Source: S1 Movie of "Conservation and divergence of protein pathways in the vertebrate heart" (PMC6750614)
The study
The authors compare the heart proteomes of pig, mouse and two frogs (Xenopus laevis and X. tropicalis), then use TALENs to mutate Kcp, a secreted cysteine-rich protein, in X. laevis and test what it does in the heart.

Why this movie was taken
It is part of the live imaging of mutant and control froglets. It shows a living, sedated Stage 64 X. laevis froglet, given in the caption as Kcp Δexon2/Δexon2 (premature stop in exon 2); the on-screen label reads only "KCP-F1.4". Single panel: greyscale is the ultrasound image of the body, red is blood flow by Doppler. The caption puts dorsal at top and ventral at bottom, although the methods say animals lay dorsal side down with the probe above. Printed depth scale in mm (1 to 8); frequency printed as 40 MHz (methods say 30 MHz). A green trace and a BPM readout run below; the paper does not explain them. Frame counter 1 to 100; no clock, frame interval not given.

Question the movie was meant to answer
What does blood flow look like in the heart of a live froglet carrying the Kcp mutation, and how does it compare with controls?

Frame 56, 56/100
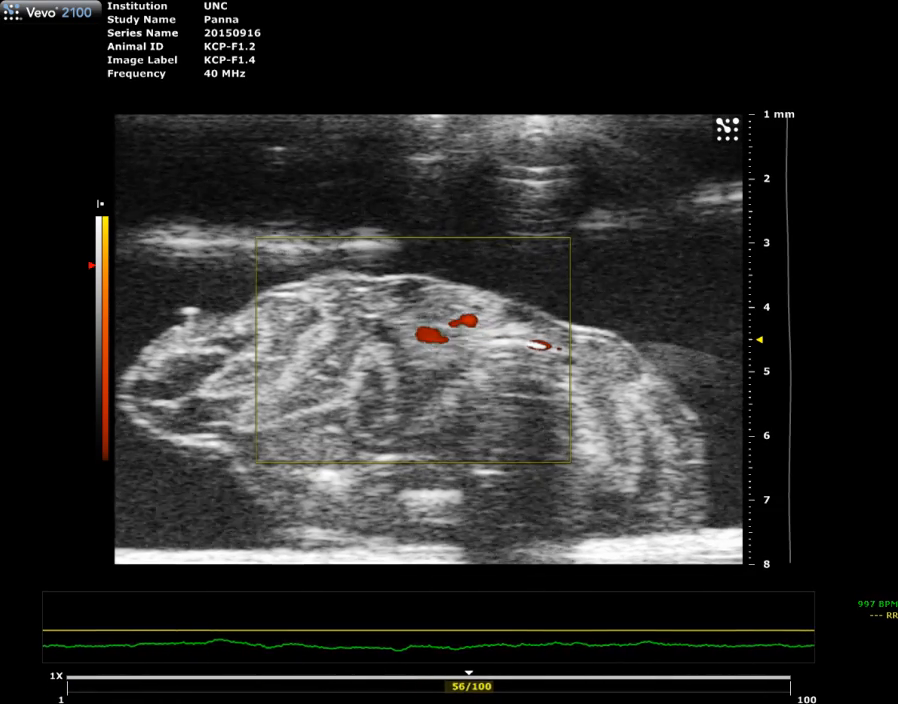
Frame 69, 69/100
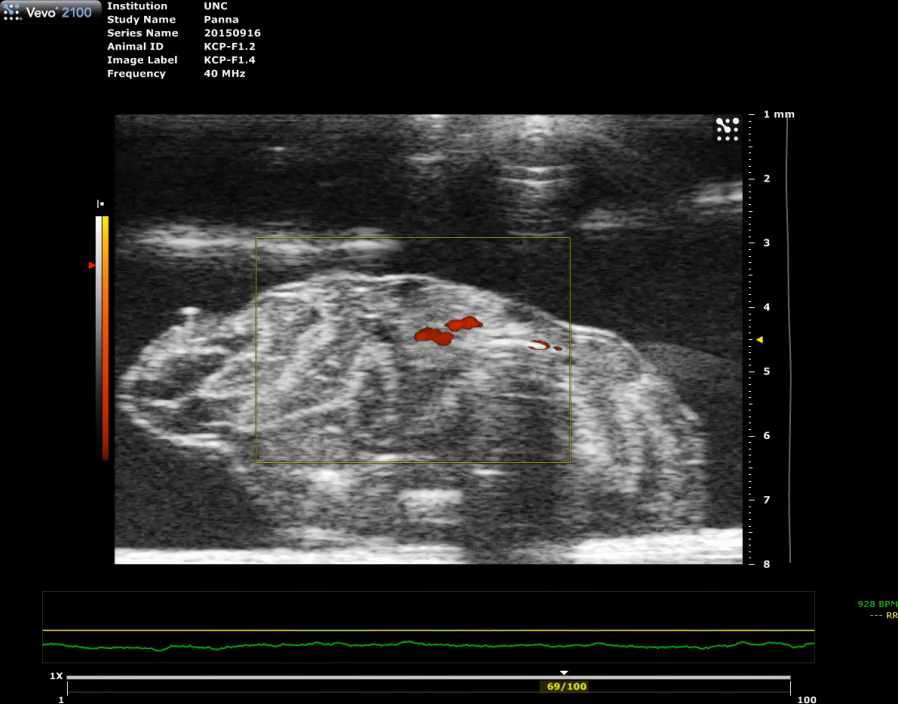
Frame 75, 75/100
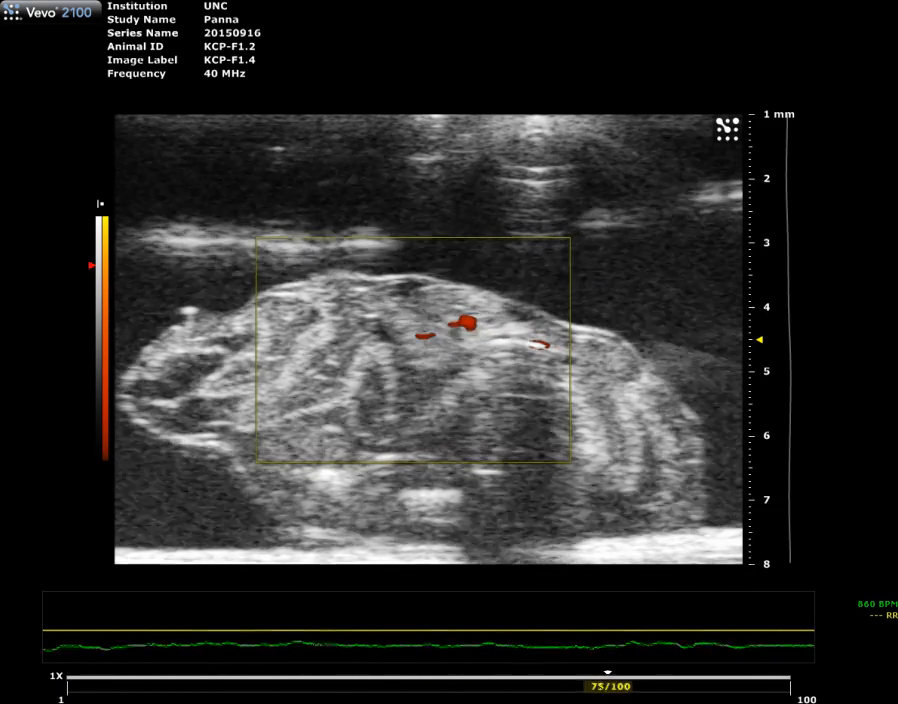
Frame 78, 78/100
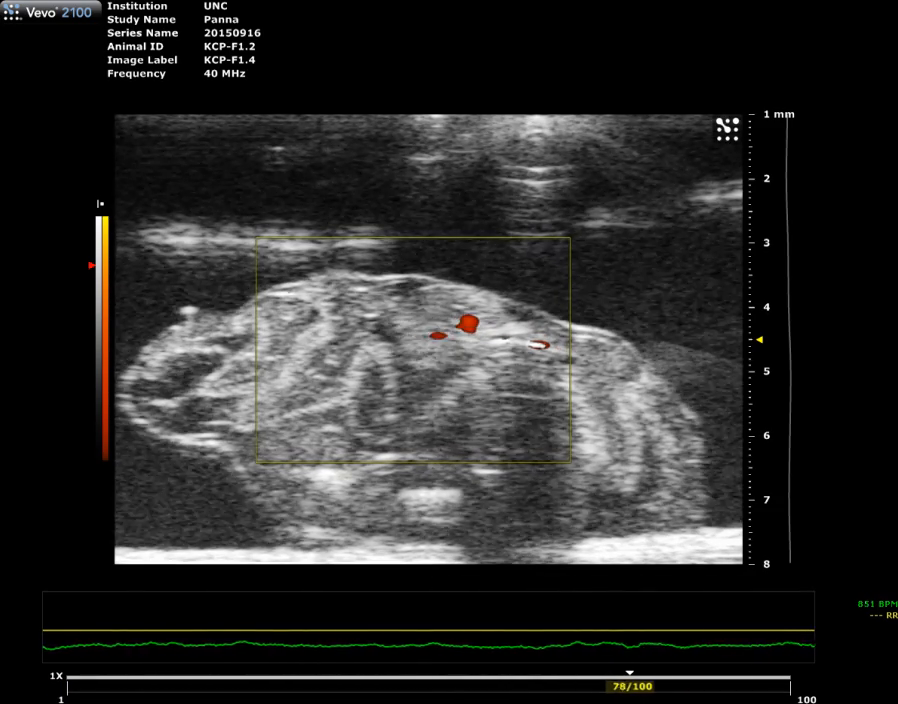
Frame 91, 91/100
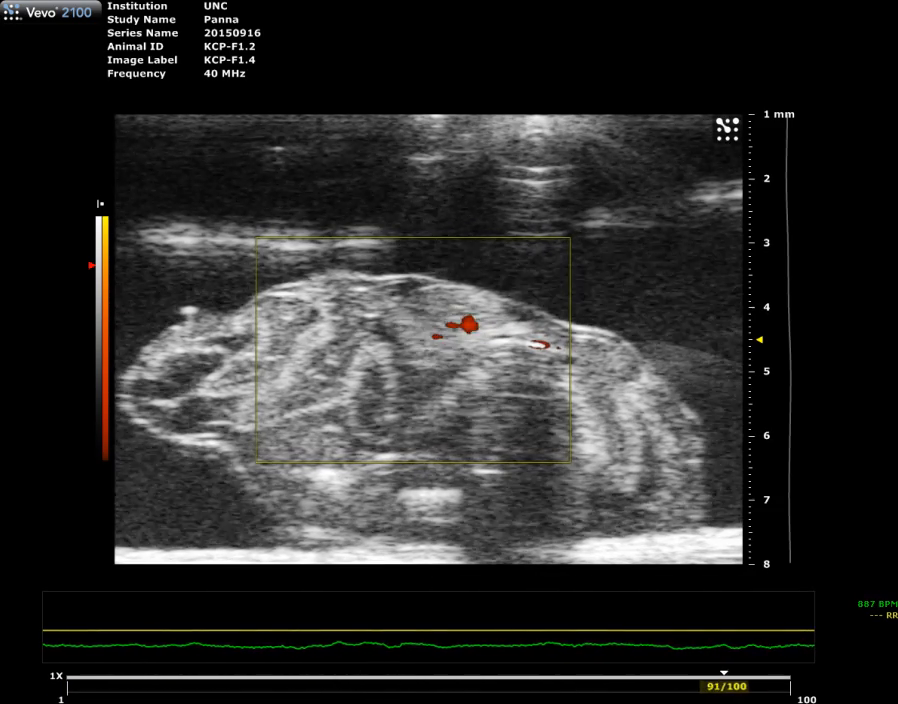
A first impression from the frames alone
The pulse takes about a seventh to a fifth of the cycle to move between neighbouring spaces, which argues against a single passive vessel. Seen: flow is strongest in the middle site or near the junction (52, 66, 81, 95), then its bulk sits headward two to three frames later (55, 69, 83, 98). The repeat is about 14.8 frames. Known: a pressure wave crosses half a millimetre of artery in a negligible part of a heartbeat. Inference: a delay this long fits two spaces contracting in turn (atrium then ventricle, or ventricle then muscular conus) better than one artery. The phase lag could help tell those pairs apart even though no wall is resolved. Slow line-by-line Doppler acquisition or persistence could add part of the lag.

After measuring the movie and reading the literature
Froglet heartbeat flow shifts sites within one frame
In one beating froglet heart, the blood-flow signal usually peaks in one spot about one movie frame before its neighbour, a shorter delay than first reported and too coarse to show whether two chambers are squeezing in turn.

First, the limits. One animal and one plane were available, with no raw data, no time scale, no flow direction and no matching control, so the tests that would settle the cause could not be run.

The movie shows two patches of blood-flow signal about 0.6 mm apart that brighten roughly every 14.7 frames. The first reader saw the signal pass from the middle patch to its neighbour over two to three frames and argued that two chambers squeeze in turn.

The order is real but modest. The neighbour peaks later in 5 of 6 scorable beats, or 4 of 6 at the lowest and highest colour thresholds; a seventh beat could not be scored. Its rise starts later in 6 of 6, by a median of about 0.8 frame and by only 0.2-0.5 in the last three. Correlation puts the lag at one frame over most thresholds. That is 5-10% of a cycle, not a seventh to a fifth; only 1 of 6 beats reached two frames. The longer figure came from stills about three frames apart and from the neighbour fading slowly. One measurement disagrees: a Fourier fit gives 3.75 frames, but it is distorted by the middle patch's second hump.

This lag does not identify two chambers. The paper describes power Doppler, which shows neither speed nor direction. A flow front crossing one cavity also arrives late at its far end, and display thresholds could supply part of the delay. The onset does not sweep smoothly between the patches.

The greyscale is more useful. Tissue around both patches changes with the beat, and control areas barely do. In two printed beats it leaves rest about three frames before the neighbour lights up; by eye all seven beats have a wall peak near that moment. This places both patches in the heart and makes a separate artery unlikely. But some wall blocks were not periodic, and contraction could not be told from expansion. The flow could be filling or ejection.

The handover was seen in none of five other movies. The closest, S3, has two regions in phase; S2's single cavity has internal phase differences of similar size. S4 lacks a clear pulse and S5-S6 lack colour. Fig 6, opened whole, and the passages read report reduced flow, not timing. Sequential activation in Xenopus hearts is known.

Verdict: a real, ordinary ordering in one animal, overstated in size, with its cause untested.

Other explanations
1. Two chambers contracting in turn (first reader): about 0.35. For: later onset headward in 6 of 6 beats; different waveforms. Against: lag only about one frame; tissue blocks around both sites start moving at about the same phase; S3 regions in phase. Needed test, not possible here: separate wall timing for each chamber.
2. Flow front moving within one cavity or through one orifice: about 0.35. For: patches merge at peak; delayed inflow fronts in a single ventricle are known (PMC1236942); S2 sub-regions also differ in phase. Against: no cavity boundary resolved; columns do not sweep smoothly. Needed: direction-coded Doppler.
3. Threshold, persistence and greyscale priority make most of the lag: about 0.25. For: power Doppler extent is not velocity; the last three onset lags are 0.2-0.5 frame; peak order drops to 4 of 6 beats at thresholds 30 and 150. Against: correlation keeps +1 at 30-130. The flash at frame 63 falls 662, 364, 152, 88, which bounds persistence if the flash itself was brief. Needed: raw unpersisted data.
4. Line-by-line sweep as the whole cause: under 0.05. Geometry gives about 0.13 frame (40 of about 313 px) if lines sweep the box once per frame; not tested.
5. Passive artery outside the heart: about 0.05. Tissue motion around both sites argues against.

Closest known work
Nearest: PMC3439475 (opened, passages): optical mapping in Xenopus laevis, lizard and zebrafish; slow atrioventricular canal, base-to-apex ventricular activation. Same: sequential activation in this species. Differs: electrical, ex vivo, no flow. PMC1236942 (opened, passages): propagation of filling flow along one model left ventricle by colour M-mode; same idea of a delayed front in one chamber, human-scale bench model. PMC6527763 (opened, passages): Doppler of atrioventricular and outflow sites in chick embryo and zebrafish, two-peak inflow; same waveform logic, other animals. What is left as new is only a rough one-frame ordering in power Doppler of one froglet; no froglet Doppler lag study appeared in 9 searches, which cover titles and abstracts of open papers only.

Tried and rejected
Fourier phase lag (3.75 frames): rejected as a transit time because middle has a second hump and its peak columns have only 12-21% of variance at the period; it remains the one measurement near the reader's figure. Block tracking for inward or outward wall motion: about 1 px or less, several blocks not periodic, so contraction v expansion undecided. Absolute frame rate from trace scroll: steady about 18.4 px/frame but no seconds scale, so no milliseconds claimed. BPM readout: not used, it varies erratically from frame to frame.

